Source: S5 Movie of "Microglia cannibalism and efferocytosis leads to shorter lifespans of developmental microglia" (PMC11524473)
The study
The authors film and fate-map individual microglia, the resident phagocytes of the brain, in living, anaesthetised zebrafish larvae to learn how long single cells last during brain development and how debris is handled.

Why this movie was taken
It follows microglia of two colours in one brain. Tg(pu1:Eos) animals express the photoconvertible protein Eos in microglia. At 4 days post fertilization, chosen microglia were exposed to 405 nm light, switching their Eos from the 488 form to the 561 form; other microglia keep the 488 form. In the frames, cyan is probably 488-Eos (unconverted) and magenta 561-Eos (photoconverted); this colour key is inferred, not printed. The paper uses "vacuole" for fluorescence-negative inclusions inside microglia. Single panel, spinning disk confocal, untreated as far as stated. Images were taken every 5 min; the caption says a 24-h time lapse, but the printed clock runs from 00:00 to 09:00 (hours:minutes) over 109 frames. Scale bar 10 µm.

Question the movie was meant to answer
What happens over time to a photoconverted microglia and its Eos signal, and how do unconverted microglia nearby behave?

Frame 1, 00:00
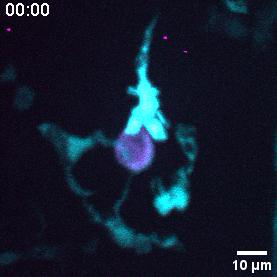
Microglia are the brain's resident macrophages. In a developing larva they extend and retract processes through the tissue, engulf dying cells and degrade them in phagosomes that fuse with lysosomes. Here the pu1 promoter drives Eos in these cells, and 405 nm light irreversibly cleaves the protein's backbone, turning 488-Eos into 561-Eos. The converted protein therefore tags both one chosen cell and its material: if that cell dies and is eaten, 561-Eos could be followed into whichever neighbour takes it up.

At the start, the photoconverted microglia is a smooth, nearly spherical body about 13 µm across, without obvious processes of its own. It carries both Eos forms, probably from incomplete conversion or new synthesis since. Rounding could mean dying, preparing to divide, or an amoeboid state; one frame cannot decide.

Unconverted microglia surround it. The brightest has a long process pointing away and two blunt arms straddling the round cell, like an early phagocytic cup, though simple overlap in depth is possible. Dimmer neighbours already touch the round cell, one from the side and another through a very thin process to its underside, and they curve around large Eos-negative spaces, which may be vacuoles or just unlabelled tissue. The dimmer neighbours show almost no 561-Eos. The brightest microglia already gives some 561 signal, but its 488-Eos saturates the display, so bleed-through could explain this and no transfer is clear yet.

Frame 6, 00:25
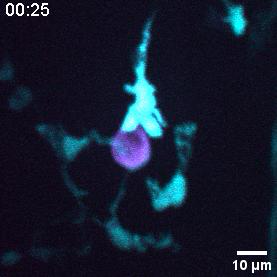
The photoconverted microglia holds its rounded state for these 25 minutes: it keeps its size and smooth outline, puts out no process, and shows no blebs, fragments or cleavage furrow. Mitotic rounding is therefore not supported so far, though not excluded, and a dying or inert cell looks somewhat more likely. Its signal shifts slightly toward 561-Eos, but thin processes of neighbouring microglia also fade in 488-Eos, so bleaching or a focus change could explain this.

The brightest microglia keeps its two arms against the round cell without advancing them. Phagocytic cups often close within minutes, so this is probably a stable contact, a stalled cup or overlap in depth, rather than active engulfment.

Other microglia are moving. The one below and to the side reshapes its lobed body into a V, one arm becoming clearer toward the round cell, probably actin-driven probing. A distant microglia brings a compact body into view. No 561-Eos has visibly passed to any neighbour.

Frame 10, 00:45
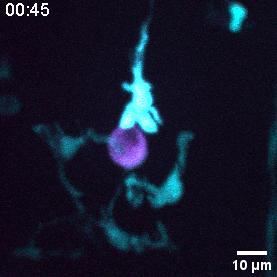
The neighbouring microglia below and to the side of the round cell now turns its probing toward that cell. Its arm grows about 6 µm in the first 10 minutes, reaching beneath the round cell, then largely stops a few micrometres short. The arm curls around an Eos-negative space, possibly a cup forming around unlabelled debris, though a bent process would look the same. Meanwhile, its opposite process collapses from a broad, hollow-looking end to a thin stalk, so this cell probably redistributes membrane and actin between arms. Whether a signal from the round cell attracts it or this is routine surveillance remains open.

Another microglia farther below curls up one process tip late in the interval, so the surrounding tissue still supports active motility. Against that, the photoconverted cell's continued rounding and immobility look increasingly like inertness or death, still without fragmentation. The brightest microglia's two arms do not advance, which further weakens rapid engulfment, and no neighbour visibly gains 561-Eos.

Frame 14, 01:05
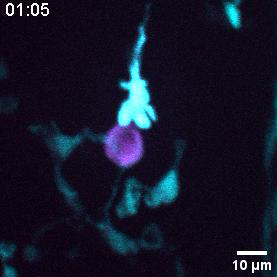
The neighbouring microglia below and to the side of the round cell turns its probing away. Its curled arm tip does not advance, but thickens and extends several micrometres in the opposite direction while the bridge to its cell body thins and its upright process fades. This looks like material shifting into a new protrusion, and it weakens the idea that the round cell steadily attracts this arm.

The microglia farther below closes its curled tip into a ring within about 5 minutes, around an Eos-negative space roughly 5 µm wide. The ring persists for the next 15 minutes, which fits a cup sealing around unlabelled debris into a vacuole, though a looped process remains possible. Its other, very thin process still reaches the round cell's underside, a contact it has held since the start, so this microglia tests one target while staying in touch with another.

The photoconverted microglia stays round and about 13–14 µm wide, without furrow or fragments, making mitosis less likely. The brightest microglia keeps its arms in place, and no neighbour acquires a discrete 561-Eos inclusion.

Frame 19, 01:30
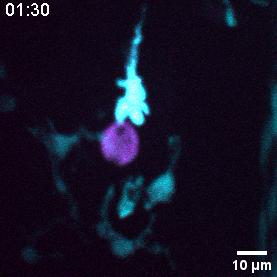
The microglia farther below rebuilds its arms. Its small ring lasts until about 01:15, then opens by 01:20 as a process rises on that side. By 01:30 this process forms a long curved arm reaching toward the body of the V-shaped neighbour. The ring was therefore more likely a looped process or a transient cup than the sealed vacuole I suggested. Its thin process, in contact with the round cell's underside since the start, persists until about 01:20, then pulls back. By 01:30 it is a thicker stub ending roughly 7 µm short, as if actin and membrane were drawn back after more than an hour of touching without engulfing.

The V-shaped neighbour's bridge to its curled arm fades, and its upright process regrows with a hooked tip, so probing appears to continue in several directions.

The photoconverted microglia stays round at unchanged size, without furrow or fragments. Its 488-Eos declines further while its 561-Eos holds steady, so bleaching of 488-Eos could contribute. The brightest microglia's arms still do not advance, but its 561 signal creeps up: in its thin tail, where 488-Eos brightness is steady, the displayed 561-to-488 ratio rises from about 0.12 at 00:05 to 0.20. Dimmer neighbours also rise slightly, so slow conversion by the imaging light or unequal bleaching fits at least as well as transfer from the round cell. No neighbour encloses it.

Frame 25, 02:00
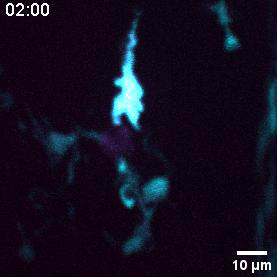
The photoconverted microglia abruptly loses its contents. It is still round at 01:55, but by 02:00 only a faint, angular 561-Eos remnant is left, with most of both Eos forms lost in one 5-minute step. Its neighbours keep their brightness, so bleaching or a general focus shift is unlikely. Loss this fast, without bright fragments, fits membrane rupture releasing cytosolic Eos, a lytic death, better than apoptotic fragmentation. Two microglial deaths filmed in the same study (S1 and S2 Movies) also lose most of their label within 5–10 minutes, one of them from a swollen body beside a bright neighbour. In culture, necroptotic macrophages round up with a smooth outline before their membrane gives way [PMC6294780]. Movement out of the focal plane is still possible. If the cell did burst, its long rounding was probably a dying state and not mitosis.

Just before this, neighbours close in. The V-shaped neighbour's curled arm reaches the round cell's underside (01:35), where a thin 488-Eos cap spreads (01:40–01:50) like a partial phagocytic cup, then draws back to a knob by 01:55. The microglia farther below joins its arm to the same spot on the V-shaped cell, so either could own the cap. By 01:55 a thin strand also runs past the round cell's flank to the brightest microglia's arm. Contact therefore preceded the loss, though causation is unproven. The brightest microglia's 561 signal keeps its slow rise without a step at the loss, so sudden whole-cell uptake by it is not supported.

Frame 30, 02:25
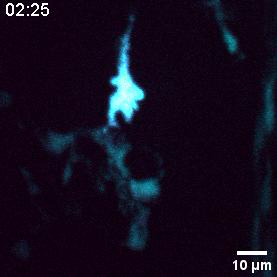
The last 561-Eos of the photoconverted microglia is gone by 02:05 and does not return, while its neighbours stay visible. This strengthens lytic death with dispersal of soluble Eos, although exit from the focal plane is not excluded.

Neighbouring microglia then move into the vacated site. The one to the side extends its process to the brightest cell's arm by 02:10, and the arm of the V-shaped neighbour climbs in from below, so by 02:20–02:25 they form a nearly continuous 488-Eos band there. Lost physical obstruction, released nucleotides such as ATP, or leftover debris could each draw them in. The brightest microglia lengthens one arm early and shortens the other, without closing its cleft.

The V-shaped neighbour's curl closes into a small ring by 02:10–02:15, then breaks up, again favouring a transient cup or loop. Its arms also border a roughly 11 µm Eos-negative space beside the death site, possibly a vacuole. A faint mixed-signal speck persists at the contact, but clear 561-Eos uptake is not evident.

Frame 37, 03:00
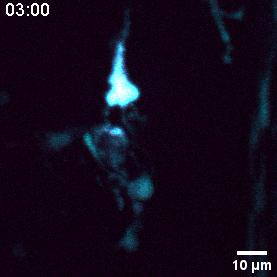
The brightest microglia now reaches into the death site and reorganises its arms. Its arms lengthen slightly until 02:40, then thin into beaded strands by 02:50, one ending in a bright foot. By 02:55 this foot spreads into a plate about 5 µm wide, still linked by faint threads, while the cell's main body becomes smooth-edged. Probably membrane and cytosol moved into the tip as it gripped a target; a severed arm tip or an arm leaving the focal plane could look similar.

The plate caps a dim, rounded structure about 11 µm wide. This was absent when the round cell vanished and took shape by 02:45 as neighbouring processes filled the site, so its rim is probably theirs and not leftover Eos of the dead cell. They might be wrapped around an Eos-poor corpse, or this could be a vacuole or a folded part of the V-shaped neighbour. A partial phagocytic cup is possible, but no engulfment is visible. The brightest cell's 561 share keeps its steady climb, which does not by itself show uptake.

Alongside it, a slender process is distinct by 02:50, while the V-shaped neighbour's lower lobe rounds up. The rim of the large Eos-negative space fades, weakening my suggestion of a stable vacuole there.

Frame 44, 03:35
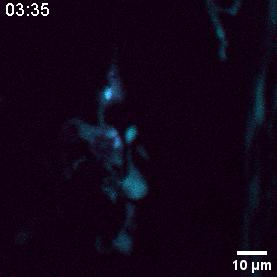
The brightest microglia now loses most of its signal, after first enlarging its foot. Its side lobe retracts by 03:10, and by 03:20 the plate has become a bright crescent about 12 µm long, joined to the cell body by a narrow neck. This supports cytosol moving into the tip rather than a severed arm. By 03:25 the crescent has widened to overlie roughly half of the dim rounded structure, but it does not close around it, so engulfment remains unproven.

Cell body and crescent then dim together, mostly between 03:25 and 03:35, leaving a faint cone with one bright spot and a thin strand. Because both dim, flow into the foot cannot explain the loss, and steady neighbours argue against bleaching. The cell may be leaking Eos as it dies, or leaving the focal plane. The remnant's mixed signal might include acquired 561-Eos, but its 561 share is no higher than the cell had before dimming, so it does not show uptake.

Meanwhile, the V-shaped neighbour's rounded lobe apparently sends up a thin stalk ending in a bulb beside the crescent, and the side microglia's process reaches the dim structure, so neighbours keep converging on the site.

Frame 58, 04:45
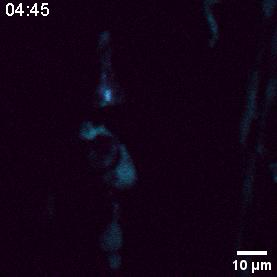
The remnant of the brightest microglia behaves more like part of a living cell than a corpse. Its cone fades by 03:45, leaving a compact mixed-signal spot that persists, but a faint process grows from it to roughly 20 µm by 04:35–04:45. This weakens my suggestion that the cell was leaking Eos and dying; partial exit from focus is likelier, though a neighbour carrying the remnant is possible. The spot may be a phagolysosome, but 561-Eos uptake is unproven.

The V-shaped neighbour probes upward until 04:00, then broadens its arm and contacts the dim structure by 04:20. That structure loses its bright spots and shrinks to a thin bridge by 04:35. By 04:45 the bridge has parted, and a thick-ended arm arches over a faint ring about 9 µm wide. This could be a forming vacuole, or simply a curved process.

The microglia farther below sends out a roughly 30 µm arm by 04:20 and withdraws it by 04:45, typical surveillance. Distant microglia also dim, so bleaching or focus drift now contributes.

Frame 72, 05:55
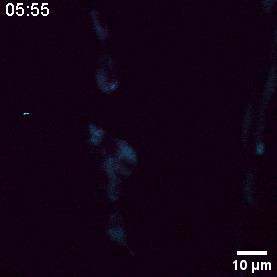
The microglia around the death site keep remodelling, without visibly sealing a phagosome. The V-shaped neighbour loses the faint ring by 04:55, weakening my forming-vacuole reading. Its arm tip rounds into a bulb, then breaks into thin, beaded strands by 05:10. From 05:20 to 05:45 faint strands again border an Eos-negative space, but only a compact knob remains by 05:55, so these look like repeated probing or transient cups. The cell also redirects downward: a lobe appears by 05:40 and becomes a process roughly 15 µm long, pointing toward the microglia farther below. Small Eos-negative areas in its body may be vacuoles or gaps between lobes.

The remnant's bright spot disperses as a broader mixed-signal body emerges by 05:10–05:20, then becomes a crescent beneath a growing, bulb-tipped process. This further supports a living microglia returning to focus, and its 561 share, about 1.5 times that of the V-shaped neighbour at equal brightness, fits its being the brightest cell. That share is no proof of uptake: it was climbing before the round cell vanished and rises in the neighbours too, as expected if 488-Eos bleaches faster or the imaging light slowly converts Eos. No transfer is visible.

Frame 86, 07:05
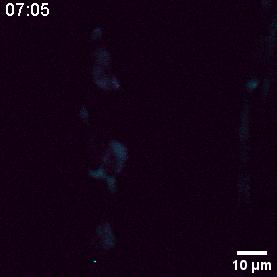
The V-shaped neighbour and the microglia farther below lose the bridge between them, and the V-shaped neighbour starts another arm. The two had also been joined at this side earlier, clearly from about 01:40 to 03:00. Now the descending process thins into a stalk spanning the gap at 06:05–06:20. By 06:30 the link has parted, leaving a stub on the lower cell that is gone by 06:40. This fits repeated contact between two cells, though a single cell pulling in a shared process is possible.

Meanwhile its upper knob swells by 06:05, joined to the body by an arch, then shrinks and disappears by 06:30, probably as cytosol returned to the body. The body becomes compact, about 12 µm wide, with shifting Eos-negative areas that look more like gaps between folds than stable vacuoles. By 07:05 it narrows while a forked process appears below, so probing continues.

The mixed-signal microglia stays in place, shortens its process and thickens near its body, further supporting survival. Its persistent edge spot could be a phagolysosome. A lone one-frame 561 speck at 06:40, away from any cell, is not evidence of uptake.

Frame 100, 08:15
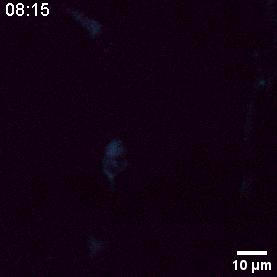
The mixed-signal microglia now draws back from the V-shaped neighbour, polarising away from it. By 07:30 its body has shortened and a thin process leads away. That process is lost at 07:50 while the body rounds, then returns by 08:05. By 08:15 the cell is a tapered body about 12 µm long, its near edge roughly 17 µm farther back. Such reshaping supports a living, motile cell. Its edge spot lags a few micrometres behind at 07:30–07:40, so it may be a phagolysosome in an unseen thin tail, or debris left behind. It still does not prove 561-Eos uptake.

The V-shaped neighbour stays in place and keeps probing: an arm to the side at 07:15, a curl around an Eos-negative space at 07:30, then a thin arc toward the departing cell by 07:50, withdrawn by 08:15. It ends compact, about 13 µm long, around a faint 5 µm Eos-negative area, which could be a vacuole or a fold. General dimming probably reflects bleaching or focus drift.

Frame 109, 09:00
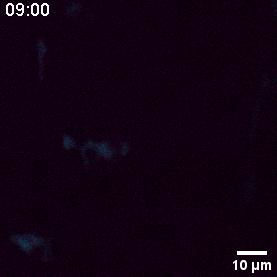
The V-shaped neighbour switches from a compact form to a branching one, so it stays highly motile seven hours after the photoconverted cell disappeared. By 08:20 the rim of its Eos-negative area fades and a knob appears above it. A process links the two by 08:30 and the body shifts into that side by 08:40, probably as cytosol flows along the new arm. From 08:45 it spreads sideways, first around another Eos-negative space, then as several arms, ending about 21 µm long with faint gaps. Neither space lasts, favouring folds or transient cups over stable vacuoles, though depth changes could hide them.

The mixed-signal microglia keeps withdrawing and is nearly lost by 09:00, by migration or focus change. The microglia farther below fades, and a larger body appears about 20 µm to the side by 08:40; this could be the same cell moving or another.

No discrete 561-Eos inclusion is visible in any neighbour, but the weak signal leaves uptake of the photoconverted cell unresolved, as is its lytic death.

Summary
Microglia patrol the larval brain with actin-driven processes and engulf dying cells. Eos conversion marks one cell, so its material could be traced into a neighbour. From 00:00 to 01:55 the photoconverted microglia stays a smooth sphere about 13 µm wide, without processes, furrow or fragments, and is probably dying. Neighbours touch it from the start, and one briefly caps its underside (01:35–01:50), but none visibly engulfs it whole. Between 01:55 and 02:05 its signal vanishes while its neighbours keep theirs, which suggests rupture or exit from focus. Neighbouring processes enter the vacated site by 02:10–02:25 and form a dim, rounded structure there by 02:45. The brightest microglia retracts its two arms and builds a foot over that structure (02:50–03:20), then dims sharply by 03:35. A mixed-signal cell, probably the same one, later reshapes (05:10–05:55) and withdraws (07:30–09:00). The V-shaped neighbour keeps probing throughout. Late dimming probably includes bleaching and focus drift.

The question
The movie answers partly. The fate of the photoconverted microglia is fairly clear: it stays rounded (00:00, 01:05) and disappears at 02:00–02:05, probably by dying, although a move in depth is not excluded. Unconverted microglia contact it beforehand, then converge on its site (02:10–03:20). The fate of its Eos is unresolved. The brightest microglia already gives 561 signal at 00:00, and in its thin tail the displayed 561-to-488 ratio climbs steadily from about 0.12 (00:05) to 0.23 (01:55) and 0.30 (03:00), with no step when the round cell vanishes. Other neighbours rise less. The rise therefore does not show uptake of the dead cell, and no frame shows engulfment or a discrete 561-Eos inclusion.

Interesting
1. The photoconverted microglia loses its contents within about 5–10 minutes after nearly two hours of rounding, without fragments. This could be lytic death (moderate confidence). Two microglial deaths in the same study (S1, S2 Movies) lose their label about as fast, but the S1 cell leaves a granular remnant for two hours or more, which is missing here. Full-depth stacks every 30 seconds, with a membrane-integrity dye and a caspase reporter, would separate rupture, apoptosis and focal exit.

2. The brightest microglia's 561 share roughly doubles while the round cell is still intact, and continues at the same pace afterwards. Slow conversion by the imaging light or unequal bleaching could do this, since neighbours also rise; gradual nibbling of the round cell through the arms is possible too (low confidence, because display saturation distorts the ratio). Raw channel ratios, unconverted controls far from any converted cell, and a lysosome marker would test it.

3. Microglia form rings and curls around Eos-negative spaces that reopen within about 5–30 minutes (01:05–01:20, 02:10–02:25). These may be abortive phagocytic cups that sample targets without sealing; in zebrafish larvae about 40% of microglial cups around dying neurons abort [PMC9674339] (moderate confidence that they are transient, low that they are cups). Membrane and PI(3)P reporters, with labelled debris, would show whether any seal.

